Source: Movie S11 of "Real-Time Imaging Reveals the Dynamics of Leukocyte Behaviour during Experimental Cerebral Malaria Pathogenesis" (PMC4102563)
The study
The authors use 2-photon microscopy through an open-skull window in living, anaesthetised mice infected with Plasmodium berghei ANKA to film white blood cells in surface brain vessels, and test how T cells affect them by transferring cells into lymphocyte-deficient mice.

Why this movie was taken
It shows the saline group of the transfer experiment. The mouse is MacGreen×RAG-/- (no T or B cells), infected, given saline instead of cells, and filmed 7 days later. Green is GFP in myeloid cells: mainly monocytes and granulocytes in blood, and also myeloid cells in the tissue around vessels. Red is TRITC-dextran injected to mark blood vessels. Single x-y plane, one panel. Methods give 1 frame per second and 0.6 µm per pixel; the printed clock (0 to 12 s over about 121 distinct frames) and 100 µm bar (100 pixels) do not match these, so true time and scale are uncertain.

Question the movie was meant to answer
How do GFP-positive cells behave in and along the brain vessels of an infected mouse given saline only?

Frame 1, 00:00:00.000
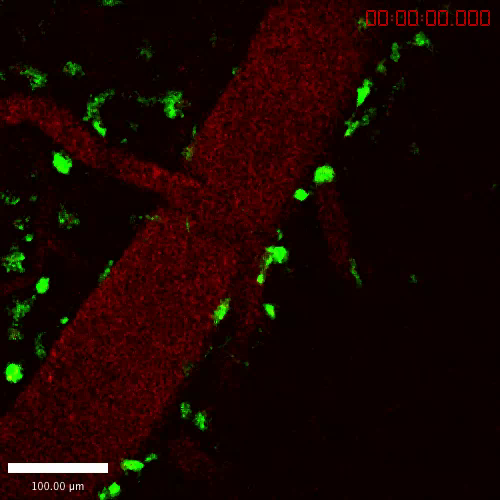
A large surface brain vessel, probably a pial venule, carries blood past resident and circulating myeloid cells, with a smaller side branch meeting it. TRITC-dextran marks the plasma, while MacGreen GFP reports Csf1r promoter activity in monocytes, granulocytes and tissue macrophages. Normally, flow sweeps most leukocytes past the endothelium; inflammation raises adhesion molecules and chemokines, so selectins slow cells into rolling and integrins arrest them. In cerebral malaria, T cells, especially CD8+ cells, are known to drive the pathology. This infected mouse lacks T and B cells and received only saline, so the movie tests how far infection and innate immunity alone bring myeloid cells to the wall.

At this moment the vessel is open and well filled, and the dextran stays largely within sharp borders, giving no sign of gross leakage. GFP-positive cells are scarce in the central lumen. Several lie along the margins, including an elongated cell at the wall that may be adherent inside or perivascular outside; in healthy MacGreen mice, GFP-positive macrophages already line brain vessels and meninges (PMC3539661). Many others sit outside the dextran: irregular, branching cells are probably meningeal or perivascular macrophages, while compact, bright, rounded cells could be macrophages or recruited leukocytes. One plane cannot always separate luminal from perivascular cells, and only movement over time can distinguish rolling, arrest and residence.

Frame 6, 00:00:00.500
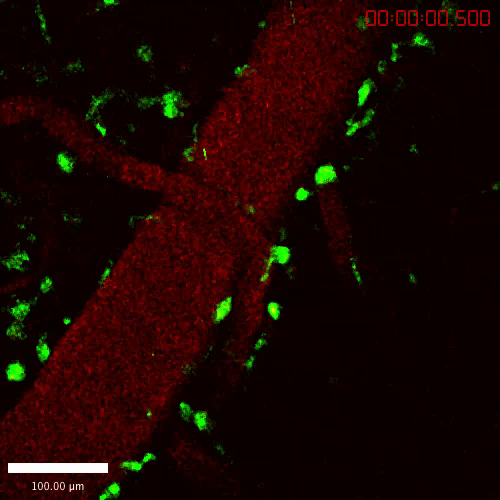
Most of the myeloid cells hold their places while blood keeps flowing past them. The elongated cell at the wall of the large vessel stays beside the same stretch of endothelium through successive frames. That rules against rolling, which reaches about 20–50 µm per second in inflamed brain vessels (PMC3539661): if frames are really one second apart, such a cell would have travelled many cell lengths by now. It does not by itself show arrest. A monocyte held by integrins such as LFA-1 or Mac-1 on endothelial ICAM-1 would look like this, but so would a resident perivascular macrophage pressed against the wall, and such cells line surface vessels without infection.

Inside the lumen, a thin GFP streak beside the wall near the side branch appears only in the current frame. It is probably a circulating monocyte or granulocyte crossing the plane too fast for the scan to capture its whole outline. The macrophage-like cells outside the vessel brighten and fade without lasting displacement, which fits tissue pulsation shifting the focal plane rather than process movement or recruitment. The dextran still stays mostly within the vessels.

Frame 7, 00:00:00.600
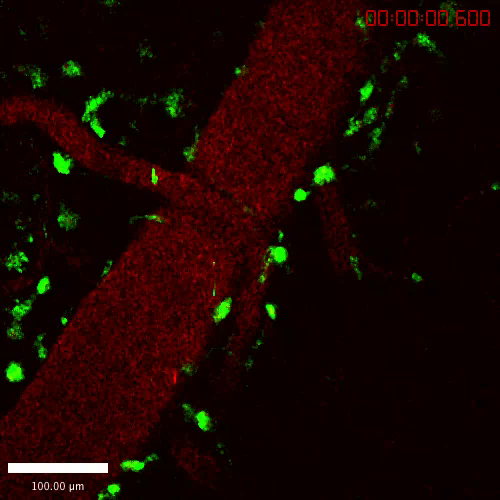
Circulating myeloid cells keep passing without being captured, now in the side branch as well as the large vessel. The streak beside the wall has gone, and a new short GFP streak lies inside the branch near where it meets the large vessel, with a fainter one in the main lumen close to the elongated cell. Each is probably a monocyte or granulocyte distorted by moving during the scan. They cannot be matched between frames, so neither speed nor flow direction can be read. Such brief passage suggests that shear outpaces selectin bonding for these cells, or that the endothelium here presents little selectin.

The elongated cell keeps its place and shape despite this traffic, as either an arrested leukocyte or a resident perivascular cell would. Outside the vessels, the curved macrophage-like cell along the branch brightens while its neighbour nearer the large vessel dims. Since the branch's dextran sharpens too, a shifting focal plane explains this better than changing GFP expression or recruitment.

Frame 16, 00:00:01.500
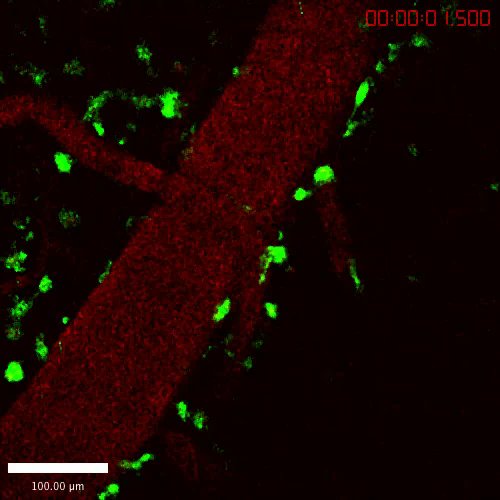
Stationary cells at the wall and fast passage through the lumen continue side by side. The elongated cell keeps the same position and outline throughout, and no passing cell visibly joins it. Circulating GFP-positive cells remain brief streaks: several cross near the wall just beside the side branch in a single frame, then vanish, and now a dotted streak lies higher in the large vessel. This is probably unimpeded transit, although slow rolling by cells outside the plane would be missed.

In two frames of this interval, most clearly the second, the focus brings out the side branch's dark-edged outline continuing across the large lumen. The branch therefore probably crosses the large vessel rather than emptying into it. Faint GFP-positive specks recur along that edge, where a perivascular process on the crossing vessel is more likely than a leukocyte adherent in the large one.

Outside the vessels, the earlier brightness pattern reverses: the macrophage-like cell nearer the large vessel brightens while its curved neighbour dims. A thin cell at the corner beside the branch also fades. With little displacement, this supports shifting focus over activation or recruitment.

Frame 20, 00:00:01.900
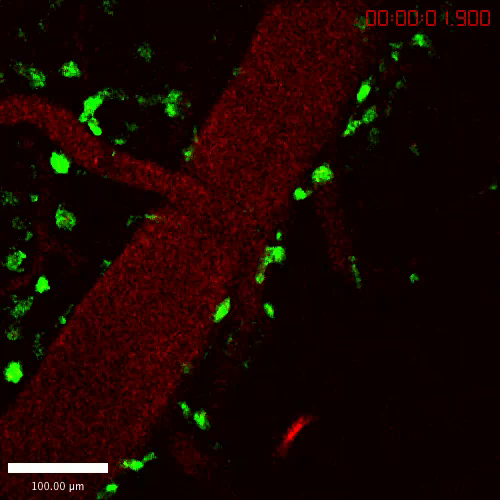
The side branch carries a circulating GFP-positive cell without holding it. Partway through the interval, a compact cell, probably a monocyte or granulocyte, appears within the branch's dextran, and by the next frame it is gone from the whole visible branch. A cell rolling along the wall would more likely have stayed in view, so free flow is the better reading unless it left the focal plane. The elongated cell stays put. A thin streak touches it in one frame and then disappears, so nothing shows lasting recruitment beside it.

At the corner beside the branch, the thin cell repeatedly shows a fine extension over the vessel edge, then loses it. This is probably a perivascular process moving through focus, or passing cells crossing there. The faint specks along the crossing edge are now barely visible, which again argues against a stably adherent cell.

Away from the large vessel, a narrow tracer-bright streak appears, and in the next frame its leading end lies about 20 µm farther along the same thin line by the printed bar. Diffuse leakage would spread in all directions; a tracer-rich column of plasma, or a tracer-laden particle, drawn out along a small vessel fits better.

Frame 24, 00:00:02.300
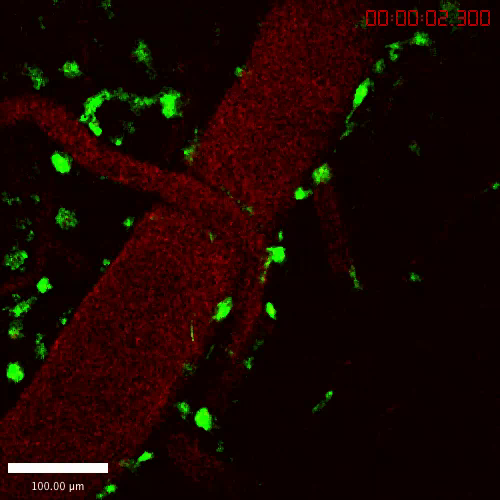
The side branch crosses the large vessel rather than emptying into it. In the current frame its dark-edged outline again continues over the main lumen, and it can be followed into a narrow dextran-filled channel along the opposite side, probably the same vessel after a bend. A partial connection cannot be excluded in one plane. GFP-positive specks along the edge fit perivascular processes on the crossing vessel.

The elongated cell keeps its place between the large lumen and this narrow channel, so a perivascular position becomes more plausible. A thin GFP streak appears nearby in the lumen in this frame only, probably another freely flowing leukocyte.

The isolated tracer-bright streak kept advancing along its line, its leading end about another 20 µm on by the printed bar while its tail also moved up, and then vanished in a single frame without spreading. A narrow GFP-positive cell now lies on that same line. The simplest reading is a small vessel lying outside the dextran-filled channels otherwise in view, carrying first tracer-rich plasma and then a leukocyte elongated by the tight lumen. A cell that merely entered focus beside the vessel remains possible.

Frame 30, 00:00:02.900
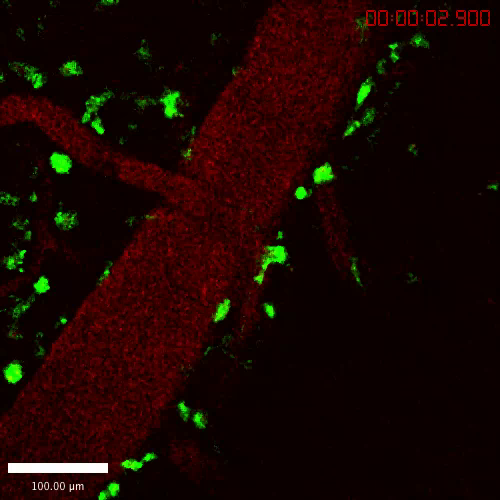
Blood flow keeps delivering myeloid cells that the endothelium does not visibly retain. Single-frame GFP streaks appear in the lower lumen, then in the upper lumen and near its wall, while faint specks cross the side branch. None remains into the next frame, so the interval shows no new arrest. With no T cells present, endothelial activation may be too weak to capture more cells, but this movie alone cannot test that.

The elongated cell still keeps its place. Across the narrow channel, a GFP-positive cell keeps its body and a process lying along the vessel, as a perivascular macrophage probably would.

The crossing outline fades and partly returns, while the bridge between the two macrophage-like cells weakens and recovers repeatedly. This reversibility fits pulsation through the focal plane rather than process retraction. The narrow cell I noted near the vanished dextran streak was gone by the next frame, so it was probably a leukocyte passing through a small vessel, not a resident cell.

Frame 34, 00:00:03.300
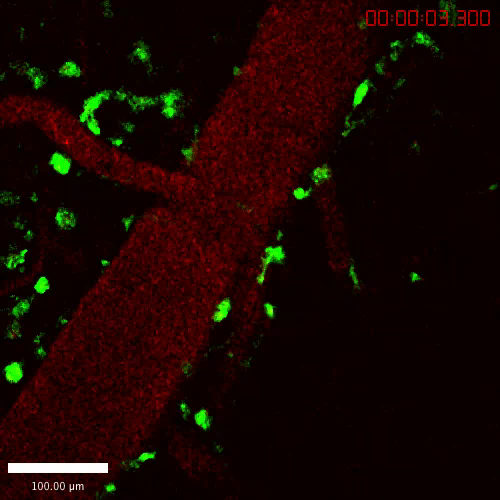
The myeloid cells around the vessels are behaving as a settled population: no cell visibly migrates, detaches or newly arrests. The elongated cell keeps its place, and long GFP streaks are absent from the large lumen, probably a short gap in traffic. A faint GFP-positive patch at the wall farther down comes and goes at one spot, so a stationary cell at the focal edge fits better than repeated passing cells.

At the corner where the branch meets the large vessel, the fine extension is present, absent, present for two frames, then absent again, always along the same path. This favours a perivascular process dipping through focus over passing cells.

Outside the vessels, a mottled, rounded GFP-positive cell shows dextran-channel specks inside its outline in several frames. Macrophages are known to take up dextran, so this may be endocytosed tracer, implying slight local leakage, though autofluorescence could look the same.

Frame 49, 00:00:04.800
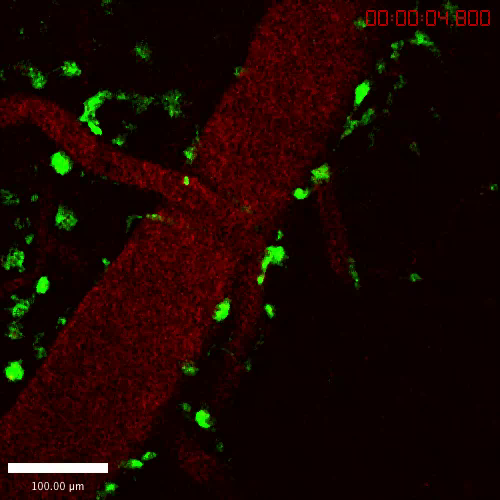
Circulating myeloid cells resume their passage after the lull, in a small burst. At the start of the interval two GFP-positive cells lie side by side in the side branch near the crossing, with a smaller one at the branch's far end, and all are gone in the next frame. Thin GFP streaks then cross the large lumen in separate frames, one over the crossing and one in the upper part. A compact GFP-positive cell now sits in the branch near the crossing, where none was visible just before. The pair shows that leukocytes can travel close together without either stopping. Brief dextran-channel streaks also cross the lumen and vanish, probably tracer aggregates or tracer-laden cells carried by flow.

The elongated cell has not shifted. Farther down the wall, the intermittent patch now resolves into a fuzzy-edged cell at the same spot, unlike the sharp streaks of passing cells, which strengthens the case for a stationary cell at the focal edge.

The corner cell's extension reappears just as the macrophage-like cell nearer the large vessel dims. The two alternate in this way repeatedly, so they probably lie at different depths, and pulsation brings one into focus as it takes the other out. That fits a perivascular process better than one being extended.

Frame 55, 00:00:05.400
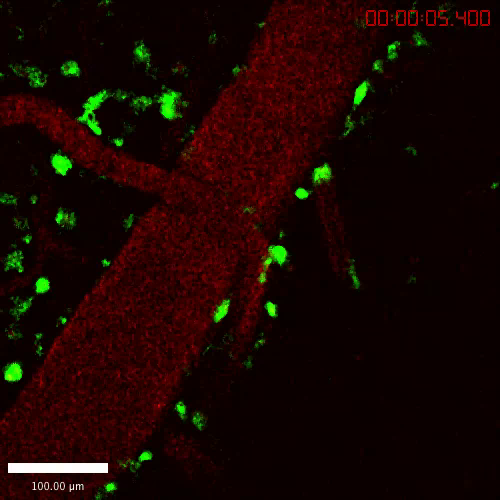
The side branch has not kept the rounded cell seen near the crossing. That cell is gone by the next frame, so it was not arrested. Another small GFP-positive cell appears once in the branch, farther from the crossing, and also disappears from the whole visible branch by the next frame, which favours free flow over rolling unless it left focus. In the large vessel, I see only short dextran-channel streaks, again probably carried tracer aggregates, and no clear GFP streak, so flow continues through another lull in visible leukocyte traffic.

The elongated cell keeps its place and outline. The intermittent cell farther down the wall has dropped from view, while of two neighbouring perivascular cells, one brightens and the other dims, fitting a tilting or shifting focal plane better than detachment.

The corner extension weakens and returns along the same path, but is absent now although the crossing outline remains visible. A perivascular process moving through focus remains likely, at a depth that need not be the branch's own.

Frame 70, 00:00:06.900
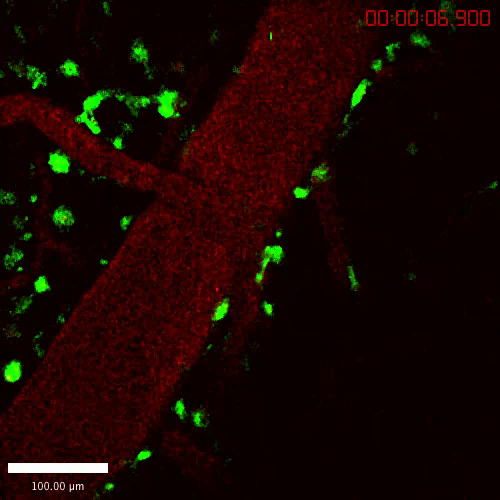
Leukocyte traffic resumes in both vessels after the lull, still without visible capture. A compact GFP-positive cell appears in the side branch near the crossing and is gone by the next frame. Smaller ones then show up midway along the branch and beside the curved macrophage-like cell, each only once. Two sightings in successive frames lie about 70 µm apart by the printed bar, so they are either one fast cell or two; later sightings fall between them, and flow direction stays unknown. In the large vessel, brief GFP streaks appear beside the near wall, then fainter toward the far wall, and now in the upper lumen. Those near the walls may be marginating, but none lingers long enough to suggest adhesion.

The elongated cell keeps its place. Its brightness tends to fall when the narrow channel beside it fades from focus and recover with it, so it probably lies at about that channel's depth. This strengthens a perivascular position between the two vessels, although which side of the endothelium it occupies remains unresolved.

The mottled cell with dextran-channel specks brightens without moving, and the corner cell's extension again comes and goes. Both fit a shifting focal plane, so seven days after saline the perivascular population still looks settled.

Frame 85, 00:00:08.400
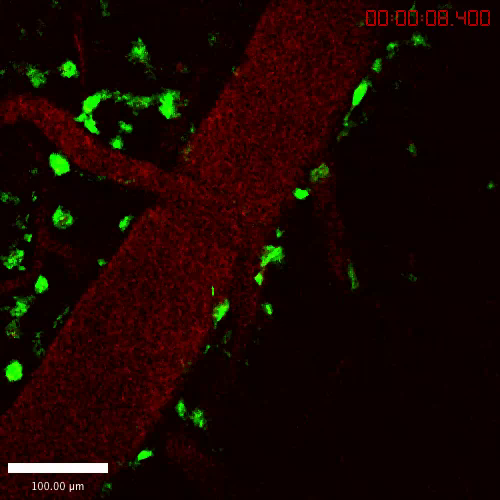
Blood keeps carrying myeloid cells through both vessels without visible capture. A bright GFP-positive cell with a fainter speck beside it appears in the side branch near its bend and is gone by the next frame sampled. Its elongated shape probably reflects fast transit rather than arrest. Later, thin streaks show up in the large vessel near both walls, and now one lies just above the elongated cell. The elongated cell has not moved or gained a neighbour, so proximity to it does not amount to recruitment.

The perivascular cells also hold their places. A cell where a narrow channel leaves the far wall briefly brightens as the curved macrophage-like cell dims, then both return, as tissue pulsation through focus would produce. The dextran-channel signal persists inside the mottled rounded cell, modestly supporting stored tracer, though autofluorescence remains possible. A thin dextran-positive line now visible in the tissue is probably a small vessel entering focus; no diffuse leakage surrounds it.

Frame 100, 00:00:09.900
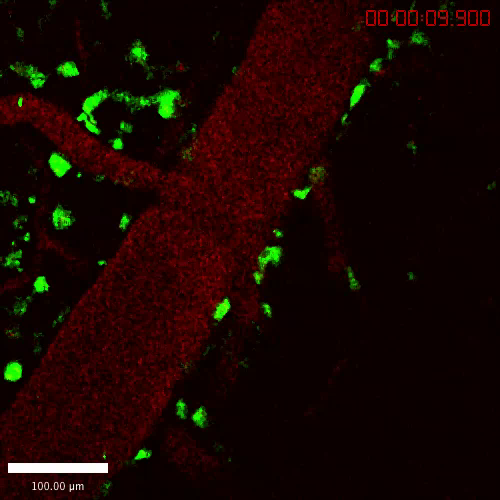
Small vessels are carrying myeloid cells through the field too. Partway through the interval a long, narrow GFP streak fills part of the channel beside the large vessel's far wall, running from the cell at its mouth almost to the cell at its other end. It is absent in the frames just before and just after, although the channel is still visible afterwards and the mouth cell just as bright. This favours a leukocyte drawn out by moving during the scan over a resident process passing through focus. A brief GFP streak also appears at the near wall of the large vessel. GFP-positive cells then show up in the side branch, and now one lies near its far end. None is seen to persist at one spot, so capture is still not evident.

The elongated cell has not moved. The mouth cell brightens and dims repeatedly in place, fitting shifting focus rather than arrival. The mottled cell still carries its dextran-channel spot at the same place within its outline. The spot seems clearer as the cell comes better into focus, which fits a stored inclusion; tracer and autofluorescence cannot be told apart here.

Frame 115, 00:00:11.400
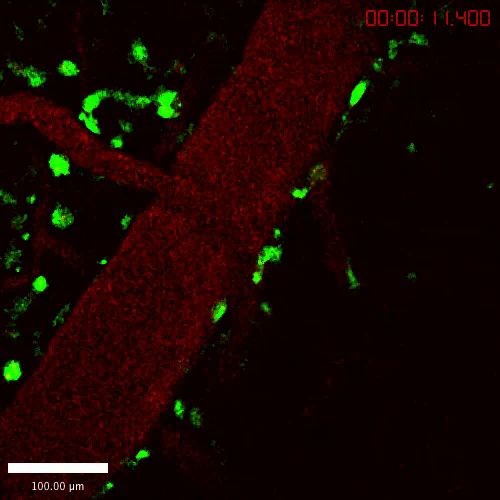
Leukocytes keep passing without visible capture, while the wall-associated myeloid cells stay where they were. The GFP-positive cell at the far end of the side branch is gone by the next frame, and others appear there once each. A short streak then appears at the large vessel's near wall just above the crossing, and later another at the far wall beside two stationary cells. Each is seen once, so even cells travelling close to endothelium show no sustained adhesion. Dextran-channel streaks also cross the lumen briefly, again probably carried tracer aggregates.

The elongated cell flickers and is dimmer by the end of the interval, without moving. The mouth cell brightens sharply and fades in place, and the cell below it keeps its body and lower process. Cells along the far wall are now dimmer on average than at the start of the recording, while tissue cells on the side-branch side are brighter. A slow drift or tilt of the focal plane explains these opposite trends better than loss or recruitment of cells. The mottled cell keeps its dextran-channel spot. Over this short recording, infection without T cells produces no visible new arrest, but attributing that to their absence requires the transfer groups.

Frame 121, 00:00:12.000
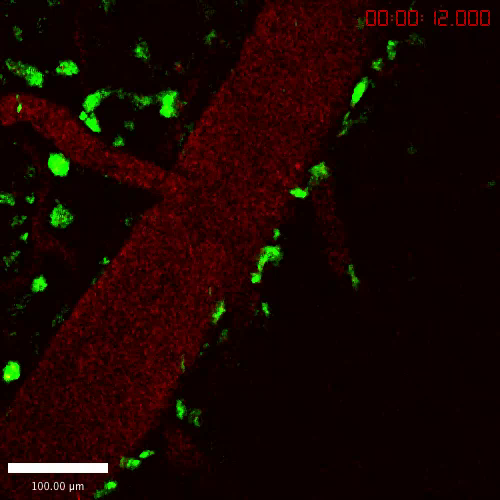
The side branch and large vessel keep delivering myeloid cells to the end of the recording, still without visible capture. In the branch, small GFP-positive cells appear at its far end, then near the crossing, then beside the curved macrophage-like cell, and now at the far end again. Pairing the first two sightings would imply flow toward the large vessel and pairing the last two would imply the opposite, so these are probably separate, fast-moving leukocytes and flow direction stays unresolved. In the large vessel, a streak appears near the wall below the crossing and disappears; now thin streaks lie just above the elongated cell and farther down that wall, too late to test for adhesion.

The elongated cell flickers in place and stays dimmer than at the start, as does the mouth cell, while cells lowest on the far wall brighten briefly without clear displacement, fitting focal shifts on top of slow focal drift. Dextran remains largely confined to vessels. With saline alone, myeloid cells are present at the wall, but this short recording shows neither sustained rolling nor new arrest.

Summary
A large surface brain vessel carries blood past myeloid cells, which either pass through, stick to the endothelium or live around the vessel. Capture needs adhesion strong enough to resist flow. In this infected mouse without T or B cells, circulating GFP-positive cells passed through the large vessel and a side branch as brief streaks or compact shapes (about 0.5–2.6 and 3.4–12.0 s), with lulls near 3.3 and 5.2 s. A pair travelled side by side at 3.4 s, and one cell was drawn out along a small channel at 8.9 s. None was seen to settle, and branch sightings in successive frames lay about 70 µm or more apart by the printed bar. An elongated cell at the large vessel's wall kept its place from 0 to 12 s, either firmly adherent inside or, more likely, perivascular. Most cells outside the dextran, probably perivascular or meningeal macrophages, also stayed put, flickering as tissue probably pulsed through focus. A slow focal drift brightened cells on the branch side and dimmed those along the far wall. The side branch crosses the large vessel rather than joining it (clearest at 1.3 and 2.3 s). Dextran stayed largely within vessels, without gross leakage. The printed clock may not give true time; a protocol for MacGreen brain imaging took one frame per second (PMC3539661), which would make this recording about two minutes long.

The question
The movie answers partly. With saline alone, GFP-positive cells fall into two groups: stationary cells along and around the vessels, and sparse cells passing through. Brief streaks, including those at 0.5 and 8.4 s, fit fast transit, as do branch cells that vanish from view within a frame. I saw no sustained rolling, new arrest, crawling or extravasation. By contrast, luminal cells mostly persist from frame to frame in this study's movie of a mouse given CD8+ T cells, while an uninfected mouse also shows flowing streaks and wall-lining myeloid cells. The elongated cell's unchanged position therefore shows stable association with the wall, not proof of infection-driven arrest. One plane cannot separate adherent from perivascular cells, and uncertain timing prevents speed measurements. Single movies cannot show whether missing T cells explain the sparse adhesion; that needs counts across the transfer groups.

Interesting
First, a thin GFP streak lies at nearly the same place above the elongated cell at 0.6, 8.4 and, faintly, 12.0 s, with others close by at 7.3 and 7.7 s. Leukocytes may follow a preferred near-wall path past this cell, or a process may dip through focus there. Confidence is low; fast z-stacks with labelled endothelium would decide.

Second, the mottled rounded cell holds a dextran-channel spot at a fixed place, detectable in most frames and clearer as the cell came into focus; at least two other GFP-positive cells hold similar spots. They may have taken up tracer after slight local leakage, or contain autofluorescent inclusions. Confidence that the spots are real is moderate to high, that they are tracer low to moderate; imaging before dextran injection, spectral separation and a macrophage marker such as CD206 would test this.

Third, between 1.8 and 2.1 s a tracer-bright streak advanced roughly 40 µm by the printed bar along a thin line, and at 2.3 s a narrow GFP-positive cell lay on that line. A small vessel may have carried tracer-rich plasma and then a leukocyte. Confidence is moderate; line scans along the vessel would test it.

